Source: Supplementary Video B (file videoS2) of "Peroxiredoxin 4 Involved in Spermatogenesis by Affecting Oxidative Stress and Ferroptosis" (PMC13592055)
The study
The authors compare wild-type mice with male mice lacking Prdx4, an antioxidant enzyme anchored in the endoplasmic reticulum, and ask what it does in the testis. Some 9-week-old males had both testes placed in a 43°C water bath for 15 min daily on 3 consecutive days; controls had 25°C water.

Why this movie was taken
It is one of four sperm recordings (wild-type or Prdx4 knockout, control or heat stress). The cauda epididymis was minced in HTF medium at 37°C for 5 min to release sperm, which were recorded for computer-assisted sperm analysis (CASA). Single panel, greyscale; no fluorescent marker is described. The small red marks are not explained, but may be a software overlay. Frame interval and scale are not given.

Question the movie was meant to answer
How many sperm are there, how many move, and how do they move, in this group?

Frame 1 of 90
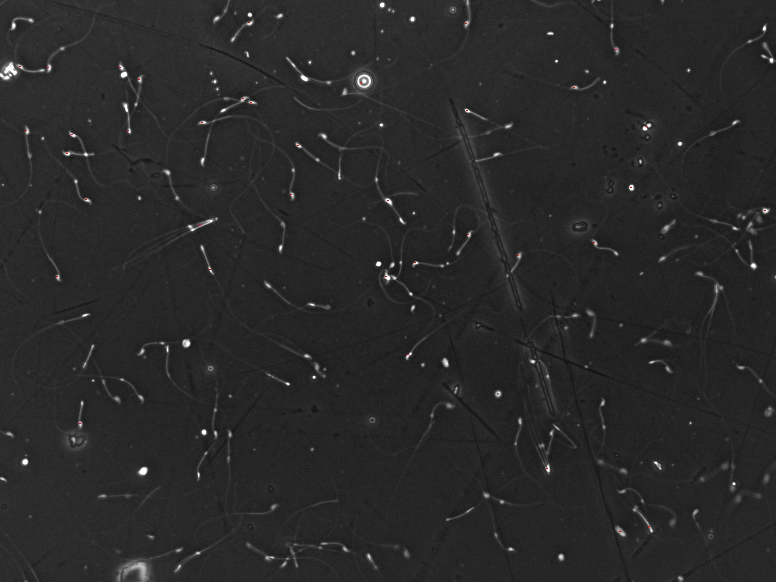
These are mouse sperm released from the cauda epididymis, the store where they acquire and hold the capacity to swim. Each cell carries a compact, often visibly hooked head, a thicker midpiece wrapped in mitochondria, and a long, thin principal piece. Dynein motors along the axoneme burn ATP to bend the flagellum; on leaving the epididymis, bicarbonate and calcium in the medium normally raise cAMP signalling and beating. The recording tests how many cells achieve this, probably after testicular heating, which in other work damages developing germ cells and adds oxidative stress. PRDX4, which removes peroxide, should be present if this is the wild-type group.

Roughly 80 to 90 sperm are present, so sperm were produced and stored. Many have an intact head, midpiece and tail, and many carry a bright bead where the midpiece meets the principal piece, probably a retained cytoplasmic droplet, which the majority of mouse cauda sperm carry [PMC3796460]. At least three small groups are joined, heads together and tails trailing in parallel, probably agglutinated, besides a central tangle. Round bodies among them may be shed droplets, other cells or debris. Flagella are caught straight, gently curved or sharply bent, but a single frame cannot separate a beating tail from a rigid one, and the marks on some heads, perhaps software detections, do not establish motility.

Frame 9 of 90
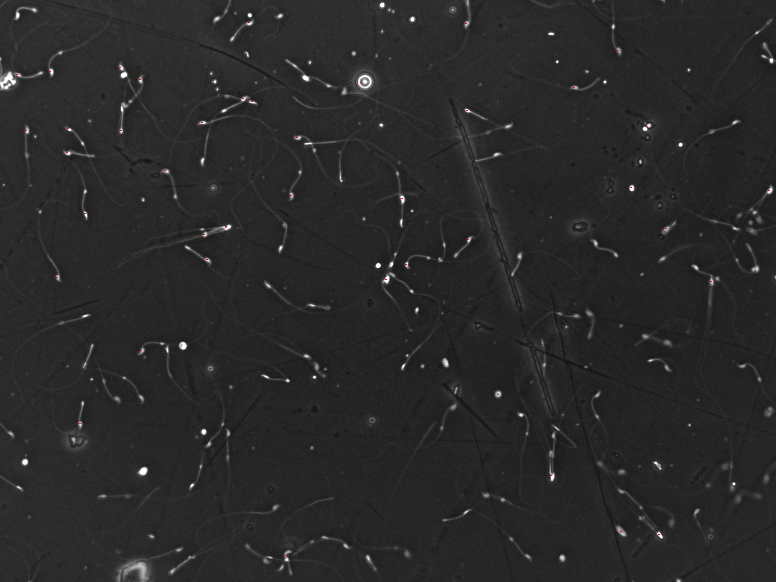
Some of these sperm have working axonemes while others do not, so motility varies from cell to cell. One sperm advances steadily head-first by less than its midpiece length while its midpiece changes curvature, as expected if dynein-driven bends travelling along the flagellum supply thrust. Others pivot more than they progress: one swings its midpiece and tail around an almost stationary head, suggesting a beating cell tethered to the glass. Many nearby sperm keep the same position and tail shape, so bulk flow does not explain the movement. These may be dead, energy-depleted or not yet activated; this short interval cannot tell which.

The bundled sperm slide forward together, heads leading, so at least one member is probably beating and carrying the rest; agglutination has not stopped movement. The bright clump near the edge shifts with a sperm whose head touches it, perhaps hauled by that cell. Without a known group or control, none of this can be attributed to heat.

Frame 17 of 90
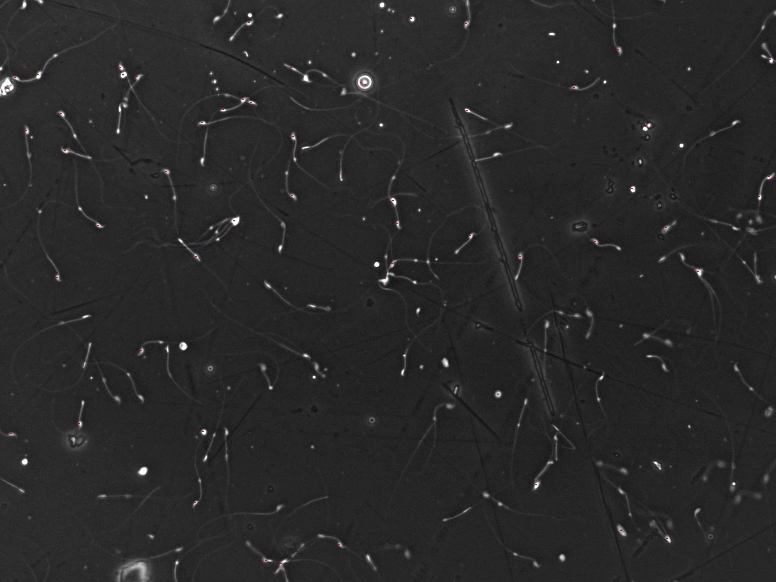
The bundled sperm are now clearly beating. Their tails stay nearly straight and parallel at first, then bend together late in the interval, and the midpieces fan apart while the heads stay joined and advance slightly. This strengthens the earlier inference and suggests that several axonemes are active, held together by adhesion at the heads, although one strong beater could also bend its passive neighbours.

Among single cells, thrust gives different results. Two neighbouring sperm progress head-first in opposite directions, one in short jumps separated by pauses, perhaps from intermittent sticking to the glass. Another keeps its head almost fixed while its midpiece bends and straightens repeatedly, so its motor works but its attachment probably prevents progress. A further sperm swims until its head meets the midpiece end of the cell attached to the bright clump; whether they adhere is unclear.

Many others still keep the same position and shape, making lasting immotility more likely for them.

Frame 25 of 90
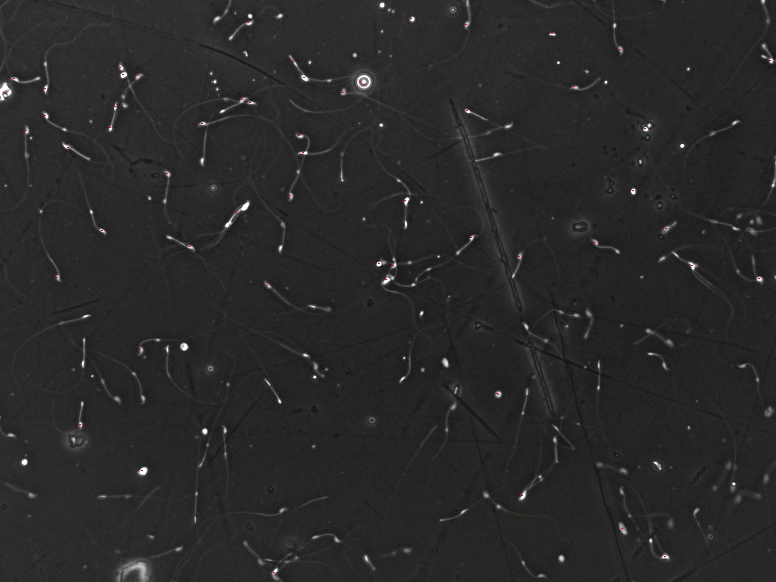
The bundled sperm go through an open-and-close cycle while moving forward. Their midpieces bow to opposite sides while the heads stay joined, then draw back into a narrow sheaf as the head cluster keeps advancing. Opposed bending fits at least two active axonemes bending out of phase better than one beater dragging inert partners, though passive buckling is still possible.

The sperm that met the cell on the bright clump did not stick. Its head pulls free late in the interval and its midpiece swings through a wide angle, so that contact was a collision, and its flagellum still generates enough force to reorient it.

The two neighbouring opposite-direction swimmers differ: one advances as its midpiece bends and recoils, while the other flexes strongly but gains little distance, so beating alone does not guarantee progress. Several sperm beside them have still not moved or changed shape, which further supports immotility.

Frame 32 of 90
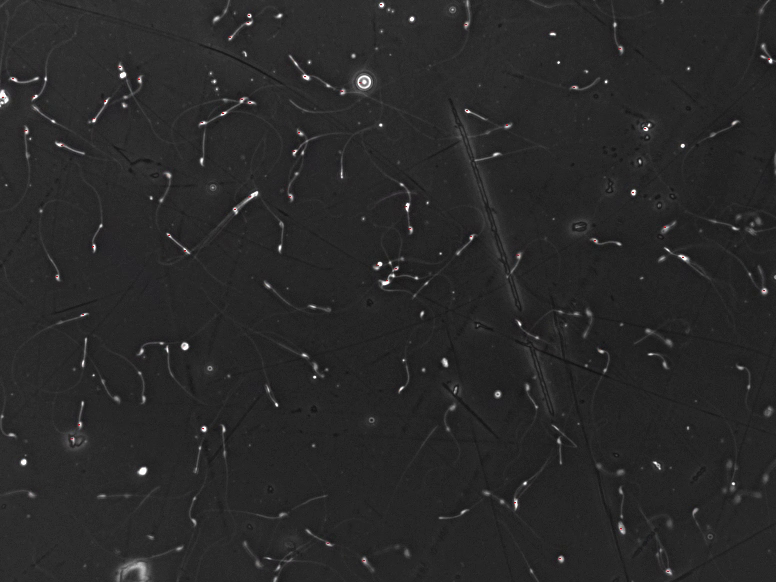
The axonemes of several sperm keep cycling, and single cells turn that beating into progress with repeated changes of heading. One free swimmer moves steadily forward while its midpiece goes from nearly straight to bowed and its head sweeps to the other side. Alternating bends would produce this side-to-side yaw. Beside the bright clump, two sperm swim toward each other until their heads almost touch; nothing yet shows adhesion.

The bundle repeats its cycle: the midpieces splay open with the heads joined, then close as the curved tails draw into a straight, parallel sheaf. Much of the head cluster's advance comes during closing, perhaps because the active flagella then push in line.

A tethered sperm flexes its midpiece into a hook around a nearly fixed head. The clump slides away from the curved cell beside it, which stays put, so my earlier idea that this cell hauls the clump looks wrong. Several other neighbours remain unchanged.

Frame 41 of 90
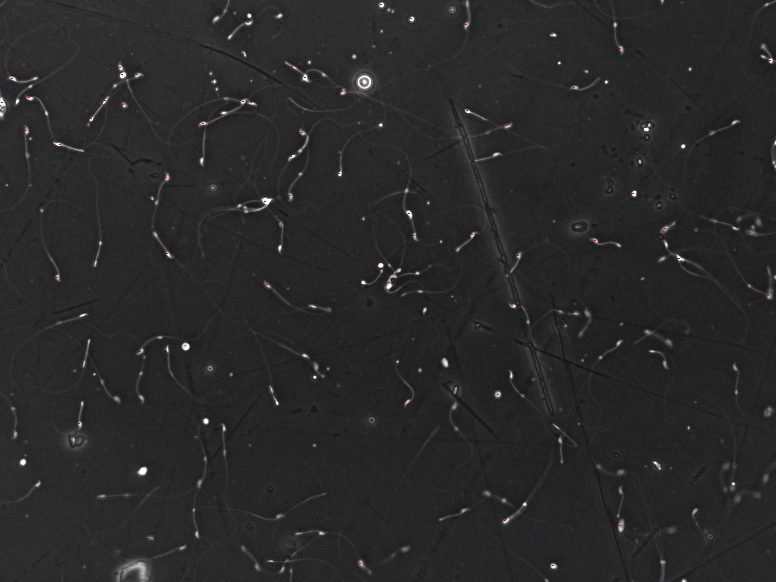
The two sperm that met head-to-head beside the clump did not stick; they slip past each other, so this was another collision rather than agglutination. One continues toward the clump as its trailing tail sweeps into a broad arc. The other's head advances early, then nearly stalls while its straight midpiece bows into a hook late on. Its dynein motors are still bending the axoneme, but probably against a head held by the glass or its neighbour.

The bundle now turns as it beats. Its midpieces arch together and then splay late on, with the heads still joined and pointing in a new direction. Unequal or out-of-phase forces from its members could cause this turn. The heads gain some ground before the bundle is fully open, so advance is not confined to closing, as I suggested.

One free sperm swims steadily head-first by most of a midpiece length, while a neighbour with a long curved tail remains fixed, adding to the case that it is immotile.

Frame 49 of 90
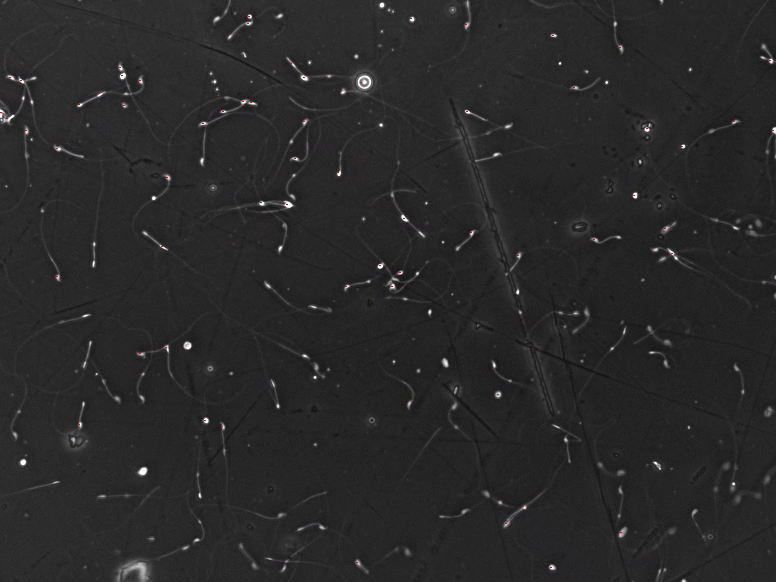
The sperm with working axonemes keep converting bending into movement, but the yield depends on what each head meets. Beside the clump, the cell that had stalled in a hook unbends its midpiece and advances in two bursts with a slight recoil between, until its head overlaps the midpiece of the still-motionless curved cell. Its hold was therefore temporary. Its former partner now brings its head against the clump, which shifts in that cell's heading, possibly pushed, though it was already drifting before contact.

The bundle narrows to a tight sheaf midway and reopens at the end, while its heads gain nearly a midpiece length and close on a neighbouring sperm. Adhesion still permits coordinated thrust.

The steady free swimmer stops advancing here: its head now holds one place, so it may have just stuck to the glass. Another cell travels backwards by about half a midpiece. Its flagellum is folded at the midpiece's far end, so the fold leads and the hooked head trails, with the principal piece running past the head. In other work, mouse sperm with such hairpin flagella also progress backwards, driven by a motile principal piece [PMC9941515]. The tethered cell repeatedly hooks and straightens around a fixed head, so it still beats without progress.

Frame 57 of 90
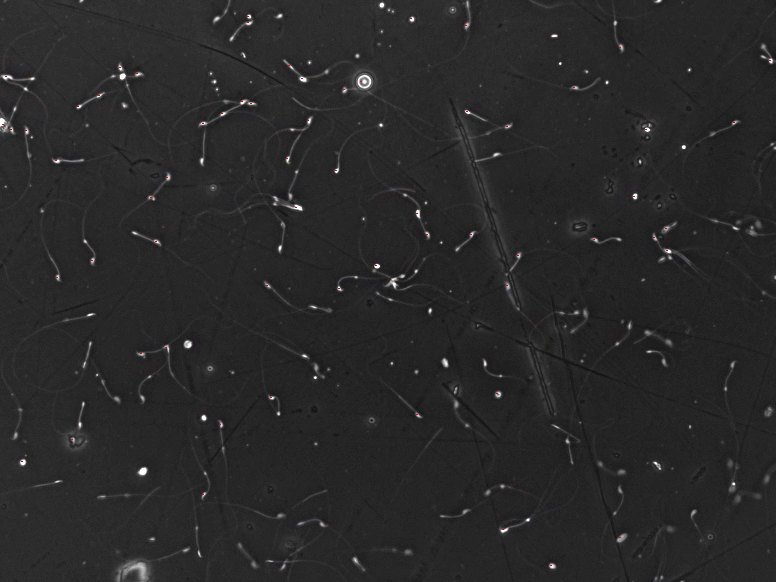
The sperm are spending similar beating effort in different ways, mainly because of what holds or meets their heads. Beside the clump, the cell that reached its curved neighbour crosses that neighbour's midpiece, then swings its head round to lie against the neighbour's head. The neighbour's midpiece straightens and shifts slightly. It was probably levered passively, but "motionless" may have been too strong. The former partner keeps its head against the clump, and the two move together in its heading, which strengthens the case for pushing.

The tethered cell hooks and straightens again around a fixed head, so its axoneme probably still has ATP and its motors still cycle; only progress is blocked. The swimmer that stopped earlier has not restarted: its head stays put while its midpiece bends, as expected of a newly tethered cell. A nearby cell swings its head sideways about the end of its midpiece with almost no advance, while the hairpin-bent cell gains somewhat under half a midpiece length, fold first. The bundle closes into a narrow sheaf early in the interval, then splays again, while its heads advance only modestly past a neighbour's head. Several other cells keep their shape.

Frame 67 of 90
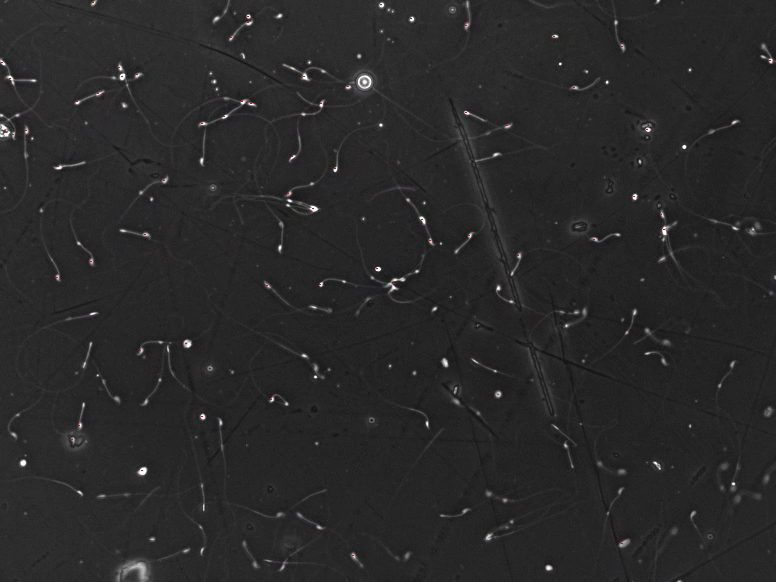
The working axonemes keep beating, and one sperm now shows the cycle clearly. Beside a small tangle of cells, it goes from hooked to straight to hooked, twice over, and its head gains most of its distance on each straightening, about two-thirds of a midpiece in all. Its motors probably bend it strongly to one side, with each opposite bend driving the head forward.

The sperm that lay against its curved neighbour's head has slid past it, so that contact was also temporary. The clump now drifts off the heading of the cell touching it, so that cell alone probably does not push it; other attached cells or drift may contribute.

The bundle gains about half a midpiece length past a single sperm that swings its midpiece around a fixed head. Another cell just above repeatedly bends and straightens with almost no progress. Several others stay unchanged.

Some cells carry marks on both head and bead, so if these are detections, they could inflate the count.

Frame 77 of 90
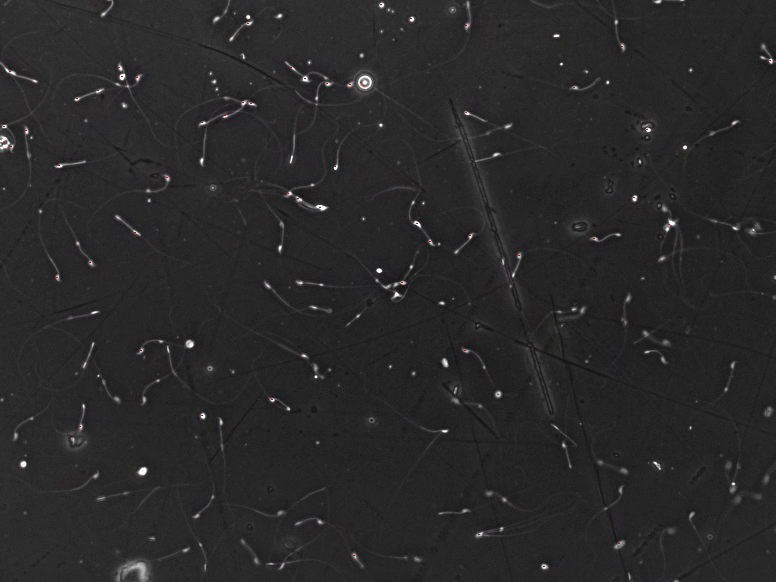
The tethered sperm now allow a rough reading of the beat rhythm. One keeps its head fixed while its midpiece goes from nearly straight to hooked, back to straight and then to hooked again, about six frames per cycle. Each hook builds and relaxes gradually over several frames, so beats are probably not being skipped. Dynein activity probably still alternates across its axoneme, even though attachment blocks progress.

Two neighbours with curved tails differ: one, the swimmer that stopped near frame 41, flexes its midpiece around a nearly still head, while the other keeps its shape. A stationary head therefore does not prove immotility, and head tracking alone could miss such weak beaters. In other work, mouse sperm also switch between free swimming and transient attachment [PMC4354980].

The sperm beside the tangle goes from hooked to straight again, gaining nearly a midpiece length head-first. Another cell swings its head about the end of its midpiece early, then almost holds. The bundle's heads advance modestly, still joined. The clump and the hooked cell against it move together past an unmoved neighbour, which revives hauling or pushing by that cell but does not prove it.

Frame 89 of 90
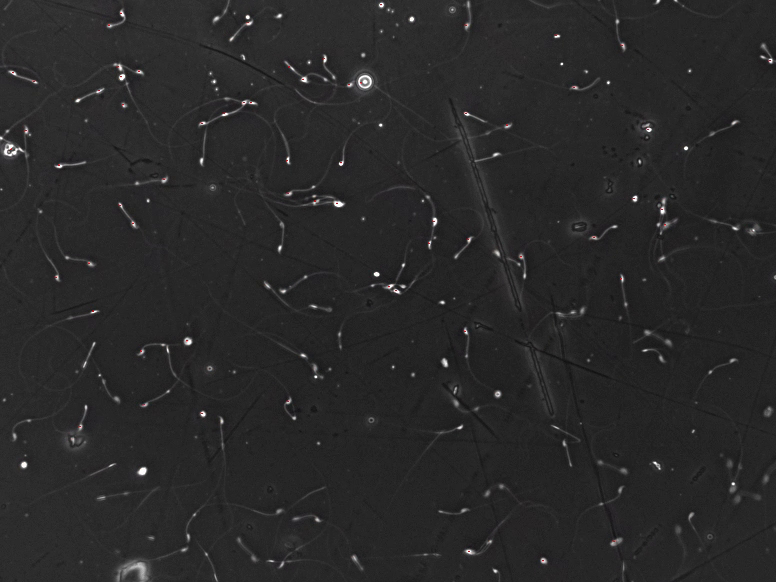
The motile sperm are still beating at the end of the recording, so their axonemes presumably kept their ATP supply throughout. A tethered cell again cycles from straight to hooked, straight, hooked and straight around a nearly fixed head, matching the earlier six-frame rhythm. It also turns slowly: its midpiece has pivoted about the head by well over 90 degrees since the start, always the same way. In other work, tethered mouse sperm that cannot roll spin like this around the attachment site [PMC4354980], so its beat is probably asymmetric. A free swimmer gains about one midpiece length, in steps as its hooked midpiece straightens, which extends the stroke pattern seen beside the tangle to another cell. Two sperm swim away from the tangle; one hooks late on.

The bundle's joined heads gain about two-thirds of a midpiece while its members stay narrow, then splay. At the clump, the attached cell unbends and its head leads the clump inward to an unmoved neighbour's tail, favouring hauling by that cell.

Many neighbours, about a third of the field, remain unchanged and are probably immotile. The marks flicker on and off individual cells, so they are unreliable for counting. Motility is clearly mixed, but without controls heat cannot be blamed.

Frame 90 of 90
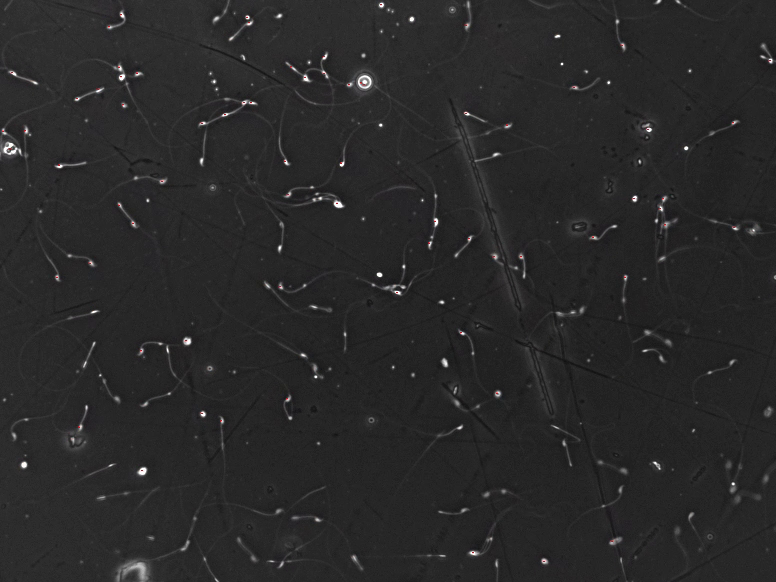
In this last single-frame step, the motile sperm complete large parts of a bend without gaining ground, so the shape change is much faster than the forward movement. One cell's midpiece goes from straight to bowed and another's from bowed to straight, each around a nearly fixed head. This fits dynein activity switching sides of the axoneme while the head is held. A third cell's midpiece dips into a shallow hook as its head lifts. The bundle's midpieces arch slightly, but its joined heads stay put.

At the clump, the attached cell's midpiece swings and its tail goes from nearly straight to strongly curved, yet the clump barely shifts, so hauling is not continuous. Many neighbours remain unchanged.

The tethered cell's step from straight to bowed is one phase of its six-frame cycle, so single frames still follow the bend. The rhythm counts frames, however, and without the frame interval it cannot be turned into a beat frequency. The population ends with mixed motility, and its cause is unresolved.

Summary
These cauda epididymal sperm swim when axonemal dyneins, fuelled by ATP, bend the flagellum against the medium. At frame 1 many cells have a hooked head, midpiece and tail, so sperm were made and stored. By frame 9 some advance, some pivot around held heads, and others keep their position and shape. From frames 17 to 49 swimmers collide and most come free, including the pair that met head-to-head near frame 32 and slipped past each other by frame 41. One steady swimmer stops near frame 41 and then bends around a held head. Around frames 67 and 89, cells advance mainly as hooked midpieces straighten. At least three groups joined at the heads also swim; the best seen, of three or more sperm, splays and narrows repeatedly, turns near frame 41, and travels about five midpiece lengths by frame 90. Several tethered cells beat about once every six frames and slowly pivot about their heads. A few cells have folded, hairpin flagella; one travels backwards, fold first. About a third of the cells never visibly beat. Adhesion, collisions, flagellar shape and axonemal activity together set progress; ATP and dynein activity were inferred, not measured.

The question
The movie answers this partly. Roughly 80 to 90 sperm are in the field (frame 1), but overlap and cells crossing the edges prevent an exact count, and the software marks rise from about 40 to 70 while flickering or doubling on one cell. By a rough hand count, about two-thirds beat or swim at some time and about a third stay still; this is not a CASA percentage. Motile sperm move by slow head-first progress, yawing or pivoting (frames 9–32), hook-and-straighten beating around fixed heads (frames 57–90), backwards as a hairpin, or as a bundle. Without a scale or frame interval, speed and beat frequency in hertz are unavailable. Across the paper's four recordings, bright bodies that hold their place for 25 frames make up about a quarter in the probable WT-ctrl file, a little under half here and in the probable Prdx4 knockout control, and nearly three-quarters in the probable knockout heat-stress file. That ordering would fit harm from heat, worst without PRDX4, but it rests on one field per group, counts debris too, and depends on file order, so it is only suggestive.

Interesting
1. Sperm joined at the heads keep moving as bundles (frames 1–90). This could be cooperative transport or simple agglutination. In other work a head-joined mouse trio progressed faster than single sperm [PMC4354980]. I am confident that they move, but unsure of any benefit here. Compare bundle frequency and speed with single cells across groups, and test adhesion with glycosidases or surface-protein labelling.

2. Several sperm beat strongly around nearly fixed heads and pivot steadily, one by well over 90 degrees. Head tracking may score these as immotile, so adhesion could be mistaken for motor failure. I am confident of the beating and moderately confident of tethering. Use non-stick chambers, flagellar tracking and faster imaging. The pivoting and one-sided hooks suggest an asymmetric beat, perhaps calcium-driven, which calcium imaging and CatSper inhibition could test.

3. Many cells carry a bright bead at the end of the midpiece, probably a cytoplasmic droplet, and a few are folded there into hairpins. In other work mouse sperm with hairpin flagella and a large droplet swim backwards with a rigid midpiece, and even wild-type sperm fold more in low-osmolarity medium [PMC9941515]. The folds here could therefore come from maturation or from the medium. I am confident of the backward movement and moderately sure of the droplet. Score hairpins and droplets blind in all four groups, at controlled osmolarity, against each cell's motility.

